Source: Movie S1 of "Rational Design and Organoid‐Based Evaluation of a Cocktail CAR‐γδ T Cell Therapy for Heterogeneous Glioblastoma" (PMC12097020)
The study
The authors grow organoids (GBOs) from pieces of patients' glioblastoma and co-culture them with human Vδ1 γδ T cells engineered with chimeric antigen receptors (CARs) against tumour antigens such as B7-H3, IL-13Rα2 and GD2.

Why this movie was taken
It is a live co-culture of one GBO with B7-H3 CAR-Vδ1 T cells. Blue: GBO, pre-stained with Hoechst (405 nm). Green: T cells, pre-stained with DIO (488 nm); the CAR vector also carries GFP. Red: propidium iodide (PI), which marks dead cells and is not specific to one cell type (561 nm). Single merged panel, imaged on a CQ1 high-content system through 200 µm in z at 10 µm intervals. Observation time 15 h, 95 frames (about 9.5 min apart if evenly spaced). No clock or scale bar is visible in the frames supplied. The methods give a 1:1 effector-to-target ratio for the co-cultures; the time between adding T cells and the first frame is not stated.

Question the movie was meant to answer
Where are the T cells relative to the organoid over time, how do they move, and does the PI signal change, where and when?

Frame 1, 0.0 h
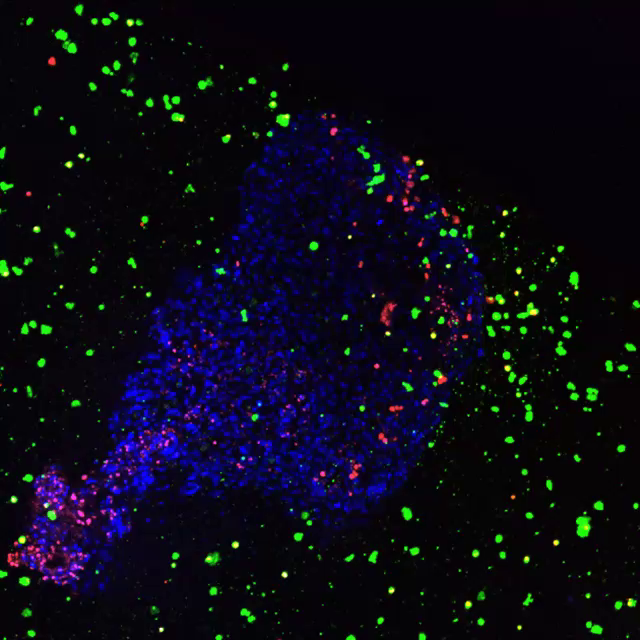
This is a patient-derived glioblastoma organoid, a piece of tumour kept as dense three-dimensional tissue, confronted with Vδ1 γδ T cells carrying a CAR against B7-H3. From other work, such a T cell must crawl to a target and form a synapse, where the CAR, alongside the γδ TCR and NK-type receptors, can trigger release of perforin and granzymes. Dying targets eventually lose membrane integrity, and PI then enters and binds their nucleic acids. The movie asks whether T cells reach and enter the tissue, and whether death follows them.

At this point the T cells are mostly still dispersed around the organoid as single round cells and small clumps. A minority overlie its Hoechst-stained nuclei, some irregular or elongated as motile or adherent T cells often are, but a merged view cannot say whether they lie on the surface or inside. Death is already present: PI is dense in the narrow lobe and patchy in the broad one, notably along the margin facing a crowd of T cells. Few T cells sit in the narrow lobe, so its death probably reflects culture or handling damage, though earlier killing is possible. Some T cells also coincide with PI and may be dying, so later PI gains must be judged against this baseline.

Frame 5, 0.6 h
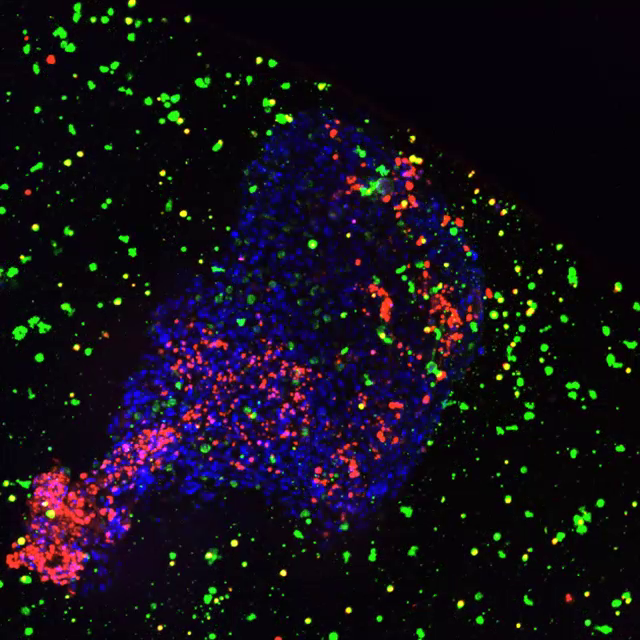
PI staining rises sharply within 40 minutes, mostly where the organoid was already marked: the narrow lobe, the patch of tissue beside it and foci along the margin facing the T-cell crowd. The signal climbs in all these places together, including areas with few T cells, and faint nuclei brighten in place. This fits PI still penetrating and saturating cells that were already leaky better than a wave of killing spreading inward. New deaths near the margin remain possible, so the first frame probably understated the baseline of death.

The T cells show no mass influx. Most outside the tissue stay close to their starting positions, while several overlying it shift and change shape, as cells probing a surface would. Beside one such cluster at the upper margin, a pale, rounded body appears, possibly a swelling, injured cell. Faint DiO/GFP signal also emerges across the organoid, perhaps dye transfer to tumour cells or T cells lying deeper. More T cells and small bodies outside now coincide with PI, suggesting some effector cells are dying too.

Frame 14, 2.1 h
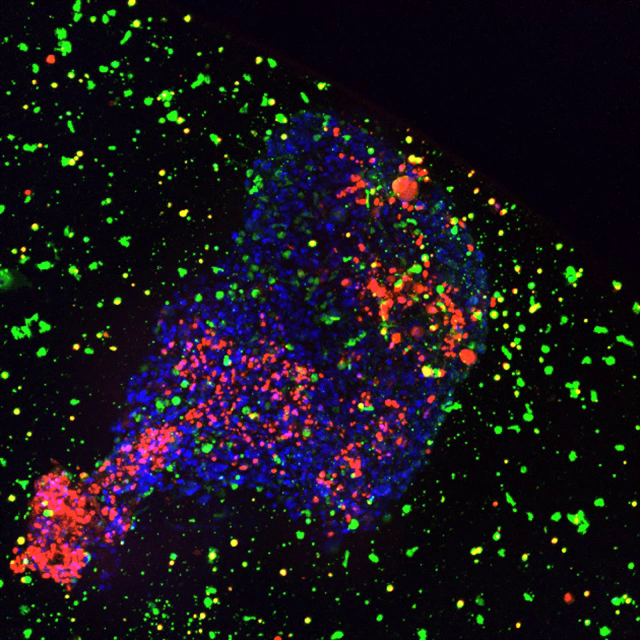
New death now looks local rather than general. The narrow lobe and adjoining patch, where PI rose earlier, have nearly plateaued, as expected of cells already dead and saturated with dye. New PI instead gathers in the tissue along the T-cell-facing margin. DiO/GFP-bright cells cluster there by about 1.0 h, before PI foci multiply around them, mainly from 1.6 to 1.9 h. That order fits contact-dependent killing, though it cannot exclude T cells gathering at failing tissue.

The pale body beside the upper T-cell cluster becomes PI-positive by 0.8 h, then persists as a large ball, supporting the earlier guess of a swelling, injured cell. A second balloon appears at the right margin by 1.6 h. Such swelling suggests lytic death, perhaps perforin damage or granzyme-driven pyroptosis, but secondary necrosis would look similar. A nearby DiO/GFP-positive body also gains PI, so it could be a dying T cell or a dye-labelled target.

T cells outside mostly stay put or shift locally, yet labelled bodies within the organoid outline increase from roughly 45 to 80 while those outside rise much less. T cells climbing onto or into the tissue would do this, and so would DiO passing to tumour cells.

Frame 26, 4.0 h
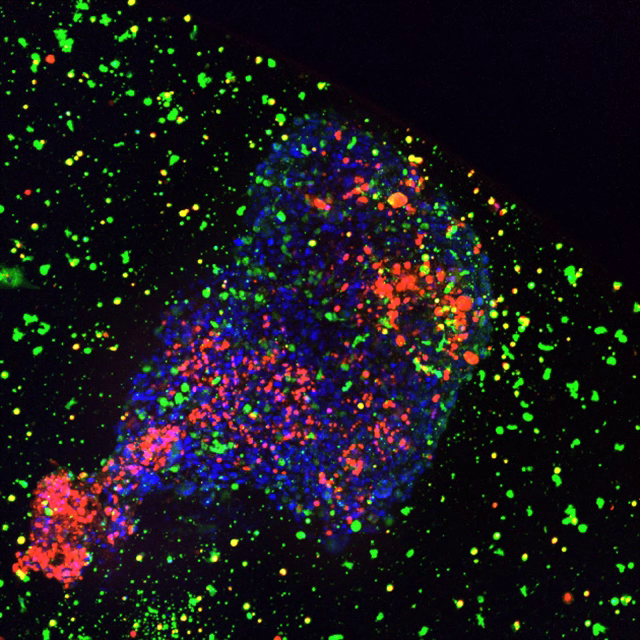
Death deepens at the T-cell-facing margin rather than spreading through the organoid. PI-positive cells there fill in and merge into a denser patch, while the narrow lobe and its neighbouring tissue barely change. At the right edge, DiO/GFP-bright cells crowd together around 3.0 to 3.4 h, and a large PI-positive body swells among them by 3.7 h. This repeats the earlier order of gathering before death and strengthens the case for local CAR-T killing, although the overlap of PI with DiO/GFP means some of the dead may be T cells.

The upper balloon shrinks abruptly between 3.0 and 3.4 h, leaving a smaller PI-positive remnant. Its swollen membrane probably ruptured, which supports lytic death without identifying the trigger. A new PI patch appears deeper within the outline nearby by 4.0 h. Just above the large body, an elongated labelled cell arrives by 3.8 h with its tip on a faint, still PI-negative body.

Labelled cells also gather along the opposite margin and near the narrow lobe without a matching PI rise, so their presence alone does not predict death here, at least within these hours; a merged view cannot show which of them truly touch a target. In other solid-tumour cells, single T-cell contacts often leave only repairable damage and several close-spaced hits are needed to kill (PMC8410835). Most T cells outside remain in place.

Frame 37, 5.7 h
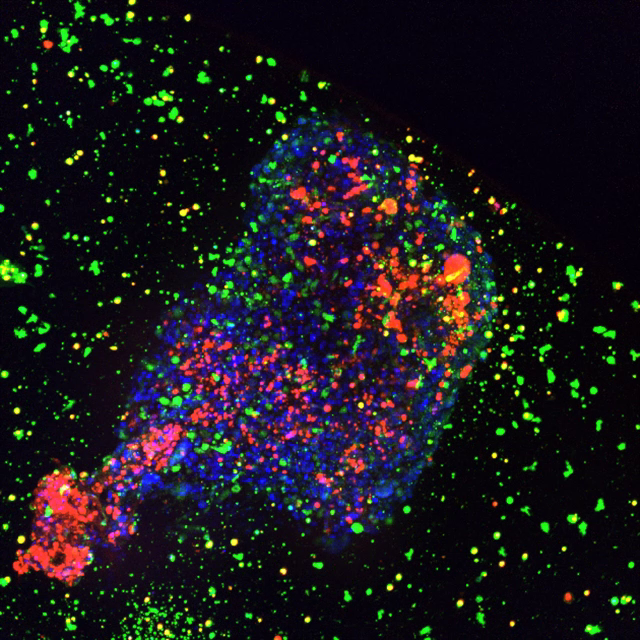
Death continues at the T-cell-facing margin, where one sequence now looks like a direct attack, and a second focus grows in the upper lobe. On the right margin, the elongated DiO/GFP-bright cell seen since 3.8 h lies against a faint body, and another labelled cell joins it by about 4.1 h. PI floods that body within one frame, by 4.3 h, and by 4.5 h it is a smooth balloon that grows to about three T-cell widths and persists to 5.7 h with the elongated cell still across it. Contact thus precedes membrane failure by roughly half an hour, as expected of a lytic hit. The size favours a tumour cell, though overlap at different depths remains possible.

The large body just below it breaks down into smaller PI-positive pieces between 4.0 and 4.6 h, so dead cells here also fragment, and PI-positive area no longer counts deaths directly.

In the upper lobe, a PI body enlarges by 4.3 to 4.6 h and scattered foci accumulate among labelled cells, so death is no longer confined to the margin; this lobe gains more PI than any other region in the interval. The opposite margin gathers more labelled cells but still little PI, which could mean delayed killing, resistant targets or dye transfer. The narrow lobe stays at its plateau.

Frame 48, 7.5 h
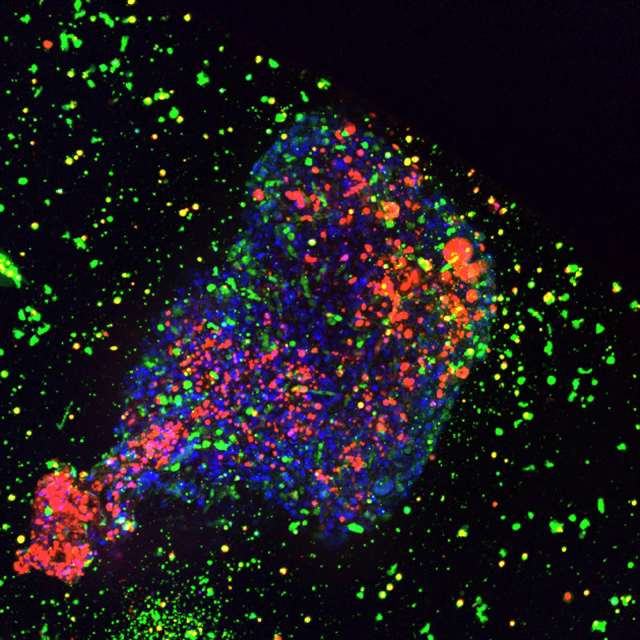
Death at the T-cell-facing margin now spreads to adjacent cells, while new sites appear at the edge of the upper lobe. The PI-positive balloon seen at 4.6 h survives the interval, unlike the earlier one that collapsed, and the elongated DiO/GFP-bright cell stays against its base. From about 6.4 to 6.7 h a second PI-positive body swells beside them and persists. This would fit one T cell engaging neighbouring targets, but a bleb from the same dying cell, or nearby cells failing independently, would look alike.

PI-positive bodies also appear at the tip of the upper lobe and on its far side by 7.5 h, so the side facing away from the main killing zone is no longer wholly spared; below it, labelled cells still lack a matching PI rise. Slender labelled cells in the broad lobe suggest T cells squeezing through tissue, though their depth is unresolved. Outside, T cells crawl and regroup locally, without mass recruitment.

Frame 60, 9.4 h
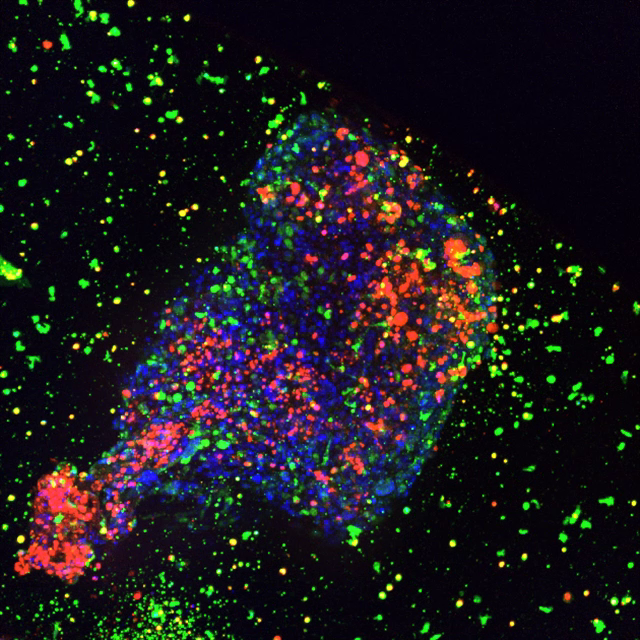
Death keeps adding sites while older corpses break down. Deeper within the T-cell-facing patch, a large PI-positive body swells by 8.5 h and persists, with a thin DiO/GFP-positive process running up to it. This would fit a T cell that has squeezed into the tissue and engaged a tumour cell, but the process is first clear beside an already swollen body, so it cannot show that contact came first. Another PI ball forms in the upper lobe by about 8.5 h, and a smaller one at the outer edge among clustered T cells, where the victim could be an effector.

The balloon that had lasted since 4.3 h shrinks and becomes irregular between about 8.8 and 9.4 h, with labelled material over it. It was therefore already permeable for hours before collapsing, so PI entry and final disintegration are separate steps.

The narrow lobe stays at its plateau. On the opposite side, death grows at the far flank of the upper lobe, where a PI body enlarges among labelled cells, while the margin below it still lacks a matching PI rise. Labelled bodies within the outline have now nearly stopped increasing, so accumulation has levelled off while deaths still appear. Outside, T cells change shape and regroup locally, some against the right margin, without mass recruitment.

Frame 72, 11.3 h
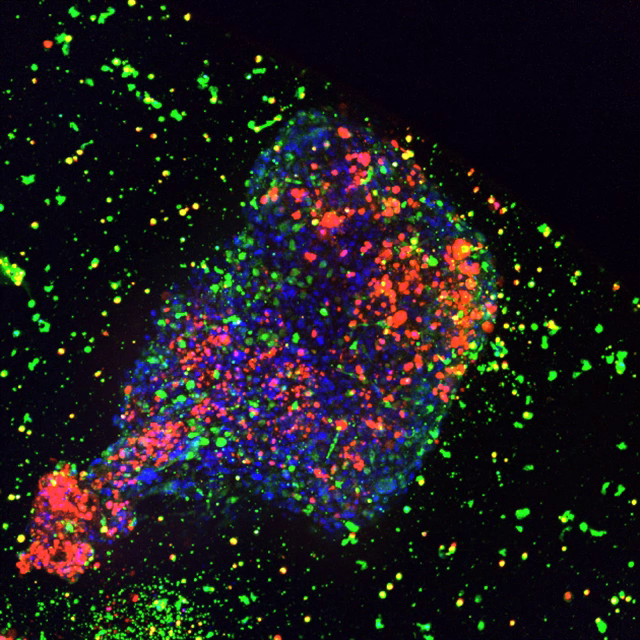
Death now mainly fills in existing zones and edges a little farther along the T-cell-facing margin. PI-positive bodies enlarge and multiply at the lower end of that patch, where DiO/GFP-bright cells were crowded at 9.4 h. This repeats the earlier order of gathering before death, but the dead could include the effectors themselves.

The clearest sequence is at the base of the upper lobe. Labelled cells crawl beside one spot from about 9.6 h, a pale, enlarged body is visible there at 10.4 h, and PI floods it by 10.5 h. Visits by T cells therefore come first, as in the balloon of 4.3 h, though the projection cannot prove contact. The round ball toward the tip becomes lobed and irregular, so new lysis and corpse breakdown run side by side.

In the lower broad lobe the order is reversed: a cell becomes PI-positive by about 9.9 h, and only afterwards does a slender labelled cell stretch as a straight rod until its end reaches the body at about 11.3 h. That cell probably crawls along a fixed track in the tissue and inspects a corpse, so a labelled cell beside PI need not be its killer. Outside, T cells stretch, crawl and clump, including one elongated near the upper tip, with no mass influx. The opposite margin is largely spared, and the narrow lobe stays at its plateau.

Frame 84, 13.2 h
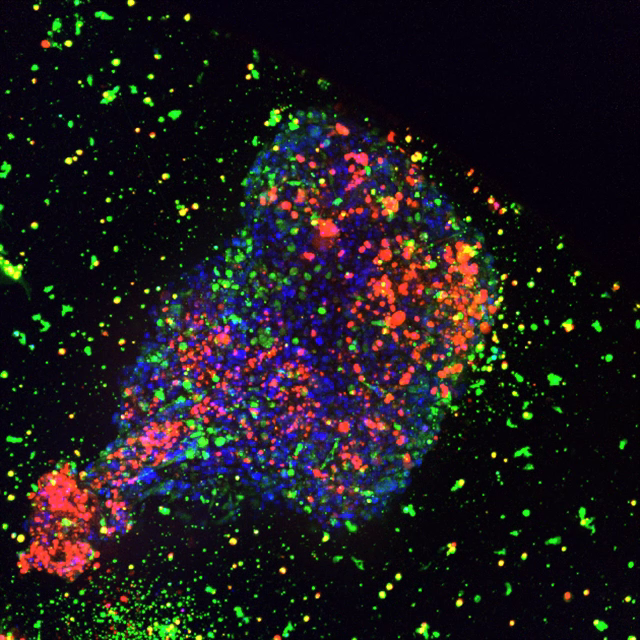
Death slows, and the breakdown of dead cells becomes the more visible process. PI extends little within the T-cell-facing patch, and at its upper end the large PI-positive bodies give way to smaller, irregular pieces mixed with DiO/GFP signal, probably fragmenting corpses with T cells or their debris among them. New deaths do appear farther down that margin, in tissue that had been clear: two cells turn PI-positive there by about 12.9 h, one after a faint signal from 12.6 h and with a diffuse halo, while labelled cells pass nearby. Fewer accessible targets, spent effectors or a local pause could each explain the slowdown elsewhere.

At the base of the upper lobe, the large PI-positive body becomes more compact, and the faint, diffuse PI beside it, barely visible at 11.3 h, grows clearer. This could be nuclear material leaking from a ruptured cell, or a neighbour starting to take up dye. The large body deeper in the marginal patch persists, with a labelled cell still beside it. In the lower broad lobe, the rod-like cell bunches up over the corpse it had reached, then stretches away again, so this encounter is reversible.

Outside, a clump of T cells travels off the right margin and lets single cells join and leave within tens of minutes before it passes out of view after 12.8 h. The elongated cell near the upper tip has been replaced by a cluster, partly PI-positive. The opposite margin stays largely spared.

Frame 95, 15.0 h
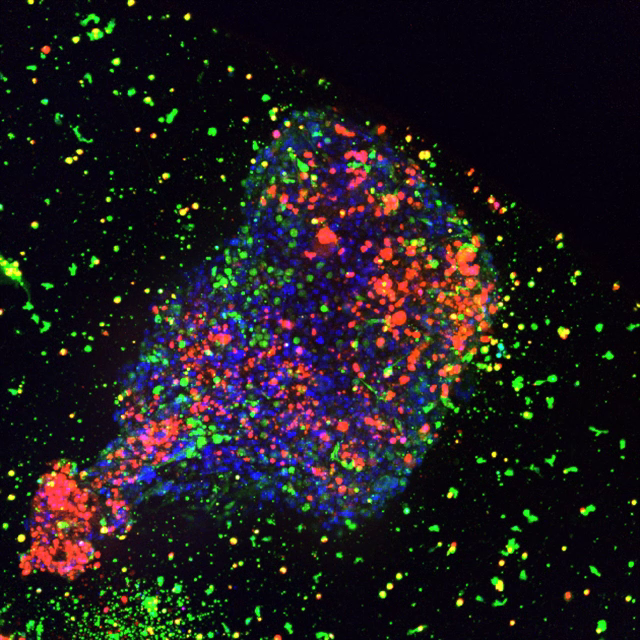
New death has become sparse by the end, although the T cells remain active. Along the lower T-cell-facing margin, one Hoechst-stained nucleus gains PI between about 13.0 and 14.4 h. Its first faint PI comes before labelled cells are seen right beside it at about 13.9 h, so their visit may follow the injury rather than cause it. It brightens without obvious ballooning, so not every death here passes through visible swelling. Elsewhere, the PI-positive patch changes mainly through corpses being rearranged or broken down.

At the base of the upper lobe, the faint PI halo never resolves into a second bright cell, which favours leaked nuclear material over a neighbour taking up dye. Irregular labelled cells appear beside PI bodies in both lobes, as would T cells probing or crossing tissue, at unresolved depth.

Outside, T cells stretch, crawl and regroup within tens of minutes, whereas PI-positive ones lie still; general exhaustion is thus unlikely to explain the slowdown, though spent killing capacity could. The narrow lobe remains saturated and the opposite margin largely spared. Over 15 h, death after the first two hours has been local. A few deaths clearly followed the arrival of labelled cells, but others preceded it, so T-cell contact is not shown to cause most of them, and without a no-CAR control CAR dependence stays untested.

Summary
B7-H3 CAR-Vδ1 T cells must crawl to tumour cells and form synapses to deliver perforin and granzymes. PI reports the later loss of membrane integrity. At 0.0 h, T cells surrounded the organoid and the narrow lobe already contained many dead cells. PI then rose across many regions together, probably largely from dye entering cells that were already leaky: PI covered about 2% of the outline at 0.0 h, 14% by 2.1 h and only 20% by 15.0 h. From 1.0 to 2.1 h, DiO/GFP-bright cells clustered near the right margin before PI foci multiplied there. The clearest attack-like sequences came at 3.8–4.5 h on that margin and 9.6–10.5 h at the base of the upper lobe: a labelled cell lay at a faint body, then PI flooded it within about ten minutes. Some cells swelled into PI-positive balloons that later shrank or fragmented: one lasted from 4.3 to about 9 h. After about 11 h new deaths became sparse, with a few along the lower right margin, and corpse breakdown dominated. Labelled bodies in the outline rose about fivefold by 6 h, then nearly levelled off. Targets, effectors and dye-labelled debris could not always be separated.

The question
The movie answers this partly. Many T cells remain around the organoid, while labelled bodies come to occupy its outline, mostly within 6 h. Outside, there is no visible mass influx: PI-positive bodies stay put, whereas PI-negative ones crawl and regroup, and the share that leaves its place within an hour grows from about a quarter to a half. PI changes clearly: a broad early rise (0.0–2.1 h), then local gains at the right margin and upper lobe, with little further spread after 11.3 h. The narrow lobe, dead early, serves as a plateau reference. New PI was only slightly more likely near labelled cells before about 4.6 h, and not afterwards, so the selected contact-then-death sequences cannot be generalised. The merged view cannot prove infiltration, which cell type died, or that the CAR caused death. That needs z-resolved data and organoids with no T cells or with non-CAR Vδ1 cells.

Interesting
1. Some dying cells balloon to about three T-cell widths, stay PI-positive for hours and then collapse, while others gain PI without obvious swelling. Lytic death may coexist with other routes; caspase-3 cleavage of gasdermin E is one known switch from apoptosis to swelling death (PMC7595122). I am confident of the shapes, not the pathway. Gasdermin cleavage assays, caspase reporters and gasdermin-knockout tumour cells would test it.

2. Labelled cells accumulate along the upper left margin with far less PI than on the right, although T cells lie on both sides (7.5–15.0 h). Low antigen, inhibition or too few closely spaced hits, as in additive killing (PMC8410835), could explain this; so could DiO passing to living tumour cells, since DiO moves between co-cultured cells elsewhere (PMC4175751). Confidence in the difference is moderate. B7-H3 staining after imaging, with CD3 and a non-transferable T-cell label, would distinguish them.

3. A cloud of fine DiO/GFP-positive particles builds up below the narrow lobe from about 1–2 h, its area growing until roughly 7 h and then holding, with a brighter granular centre later. A spread cell gathering vesicles or T-cell debris would do this, but settling material could too. Confidence in its origin is low. Membrane, CD3 and myeloid staining, plus a dye-only control, would help.

